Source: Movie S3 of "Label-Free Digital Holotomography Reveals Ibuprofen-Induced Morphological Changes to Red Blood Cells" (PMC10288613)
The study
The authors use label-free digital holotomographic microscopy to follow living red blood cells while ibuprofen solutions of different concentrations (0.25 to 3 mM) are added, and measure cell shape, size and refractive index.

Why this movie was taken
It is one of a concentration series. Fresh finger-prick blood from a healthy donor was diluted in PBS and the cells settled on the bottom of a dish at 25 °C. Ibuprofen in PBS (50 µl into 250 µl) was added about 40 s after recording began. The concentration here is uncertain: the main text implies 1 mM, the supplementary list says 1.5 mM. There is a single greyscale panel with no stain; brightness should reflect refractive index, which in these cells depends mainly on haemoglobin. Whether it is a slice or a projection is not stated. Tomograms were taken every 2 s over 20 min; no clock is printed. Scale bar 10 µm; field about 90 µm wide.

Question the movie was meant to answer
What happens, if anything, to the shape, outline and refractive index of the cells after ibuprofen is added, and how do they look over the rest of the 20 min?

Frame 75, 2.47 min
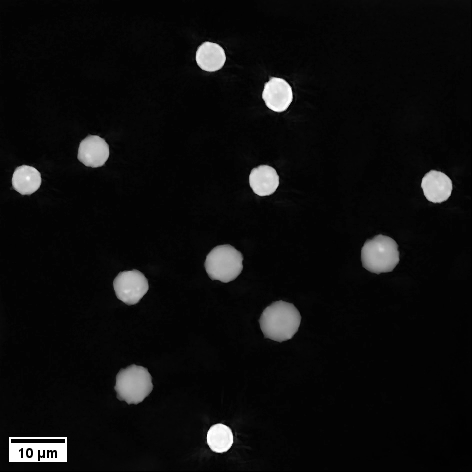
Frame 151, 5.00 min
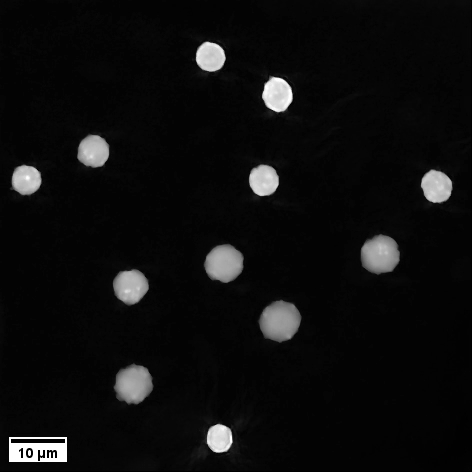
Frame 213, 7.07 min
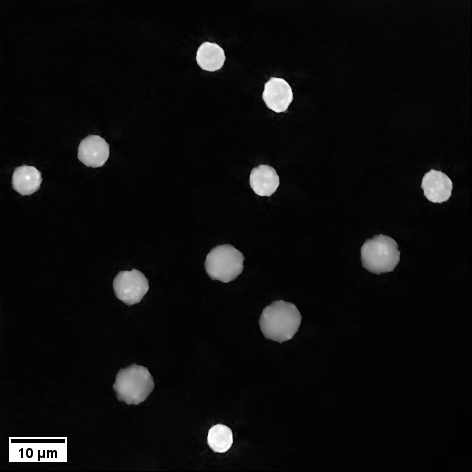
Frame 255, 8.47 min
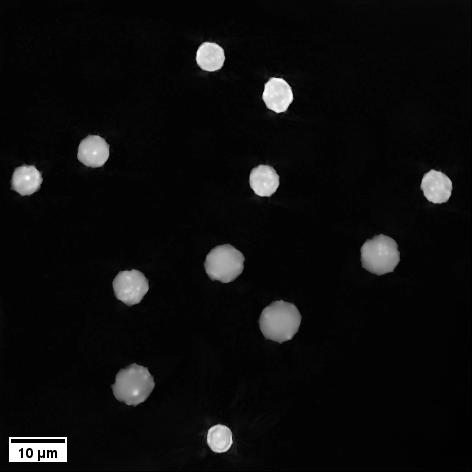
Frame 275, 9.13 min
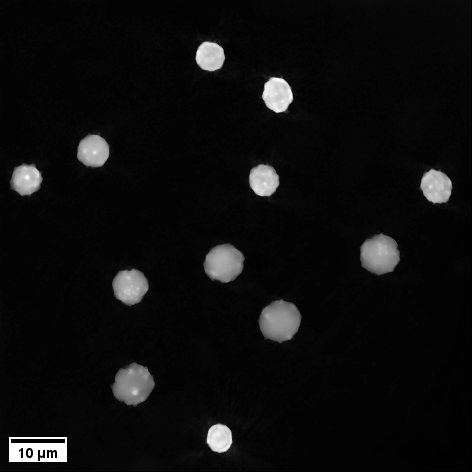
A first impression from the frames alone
Crenation is non-monotonic: spicules appear, fade, then return larger with the drug still present. Frames show short sharp spicules at 0.80 min, much smoother edges by 1.00-2.5 min, then a return of larger bumps from about 3 to 13 min and little change afterwards. Nothing was washed out. Established: echinocyte stages run from few large spicules to many small ones on a sphere, so larger spicules with slight broadening resemble a step back. Inference: outer-leaflet excess may peak early and partly fall as ibuprofen crosses to the inner leaflet, leaving cells arrested short of the disc. The companion recordings presumed to be lower dose, where some cells regain dimples, fit the same process going further. Spectrin creep or merging of unresolved microspicules at constant mismatch is an equally open alternative.

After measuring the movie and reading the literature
Drugged red cells go bumpy, smoother, bumpy again
Within seconds of ibuprofen being added at high dose, red blood cells sprouted bumps; in 10 of 12 cells the outline then became smoother by about one minute, and in all 12 it roughened again over about ten minutes, although nothing was washed away.

The cause of this sequence is untested: drug concentration at the cells was not measured, and no non-crossing compound, flow exchange or PBS-only addition is available. What is seen is firmer.

Ibuprofen turned every resident cell of this field spiculated within seconds. Outline roughness in 12 cells rose from a median of 6.0 to 20.1 by 0.8 min, fell to 14.7 at about 1 min and climbed to 24.3 by 12-14 min, with noise near 0.65. The fade occurred in 10 of 12 cells and the regrowth in 12 of 12. The smooth moment is a brief minimum, not a plateau. The claim that bumps return larger is not general: 9 of 12 here (p=0.18) and 3 of 11 at 3 mM. Bumps on the cell face increased clearly in only 6 of 12 cells. The two cells set apart by the first reader regrow outline roughness but keep shrinking in area, unlike the other ten.

This is not a slice effect: the authors' 3D rendering of a 1.5 mM cell is lumpy at 0.8 min, near-smooth at 1-2.5 min and strongly bumpy by 7-10 min. The 3 mM field repeats it (9 of 11 fade, 11 of 11 regrow). At 0.25 and 0.5 mM, regrowth is seen in only 2 and 1 of 10 cells, and most cells return towards discs. The claim is therefore limited to two high-dose fields.

The first reader proposed drug crossing to the inner leaflet. It remains possible, but a plainer cause was missed: concentrated drug is dropped into the dish with no mixing described, so cells may meet a brief excess. In the paper's second 1.5 mM field the response takes some 2-5 minutes and barely overshoots, and step-back half-times do not follow dose. Against dilution, both 3 mM fields step back alike and there is no consistent spatial trend. Merging of spicules gets no support from bump spacing, which is flat. Later bumps sit partly where earlier ones did in 10 of 12 cells (median r=0.57), but pre-drug shape explains part (0.35).

The paper displays this without describing it: Fig 5F shows the smooth stage and regrowth, and Figs 5G-J, S4 and S5 plot the partial rebound, while the text says spicules "never dissolved". The stages and their reversibility are known. I rate it real and modest, a new case of a known kind. Exchanging the drug at fixed concentration in a flow cell would separate dilution from leaflet crossing.

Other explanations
1. Leaflet redistribution (first reader), about 30%. For: allows step-back at constant dose, and full recovery at low dose. Against: half-times not dose-ordered, and fields at one dose differ. Not tested: no ibuprofen crossing rate for red cells was found.
2. Spectrin creep or merging of unresolved microspicules, about 12%. For: bumps partly return at old sites in 10/12 cells; the two compact cells regrow outline roughness while their area still shrinks, which fits remodelling without whole-shape relaxation. Against: mode number flat; 10/12 cells also step back in area. Unresolved spicules cannot be excluded.
3. Volume, pH or crushed-tablet excipients, about 8%. Against: single-cell volume nearly flat after 3 min at 1.5 mM (Fig S5E). No pH or excipient control found.
4. Imaging artefact, under 2%. Against: 3D rendering repeats it; frames and background sound. The brightest cells are near saturation.
5. Addition shock alone, under 5%. Paper reports no shape change with the same volume of ddH2O (text a check, legend; panel not viewed). PBS-only addition not shown.

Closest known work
Nearest: PMC10288613 (source, opened): same movie; displays the smooth stage and regrowth for one cell (Fig 5F) and plots the sphericity overshoot. Left as new: the count (10/12 and 9/11 cells fade, 12/12 and 11/11 regrow), the timing of the minimum, and the partial same-site return.
PMC6474605 (opened in passages): the disc-echinocyte-sphere stage ladder and its reversibility; no drug time course. Cites Rudenko 2010 on erythrocyte states, transitions and trajectories, which I could not open and which may already describe multi-phase responses.
PMC7650631 (opened in passages): ibuprofen position in model bilayers, no increase in permeability; no red-cell kinetics.
PMC11854928 (opened in passages): saponin dose-dependent echinocyte, stomatocyte and spherocyte forms; no loss and return of spicules in passages read.
PMC9693523 (abstract opening only): spin-labelled ibuprofen lies in both leaflets.
Nine searches found no paper with this sequence at nominally constant drug; older closed literature was not reachable.

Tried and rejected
- First roughness run on all four fields used too small a window and clipped large cells to zero; discarded, replaced by a check.
- Runs that crashed or returned nothing were redone.
- Coarsening of bumps: not found, mode number flat.
- "Returns larger": not supported as a general statement (9/12 at 1.5 mM, 3/11 at 3 mM).
- Spatial wave across the field: no consistent trend.
- z-slice artefact: rejected by the 3D rendering.
- Face texture as a universal index: rises in only 6/12 cells.
- The first reader's two exceptions: rejected for outline, upheld for projected area.

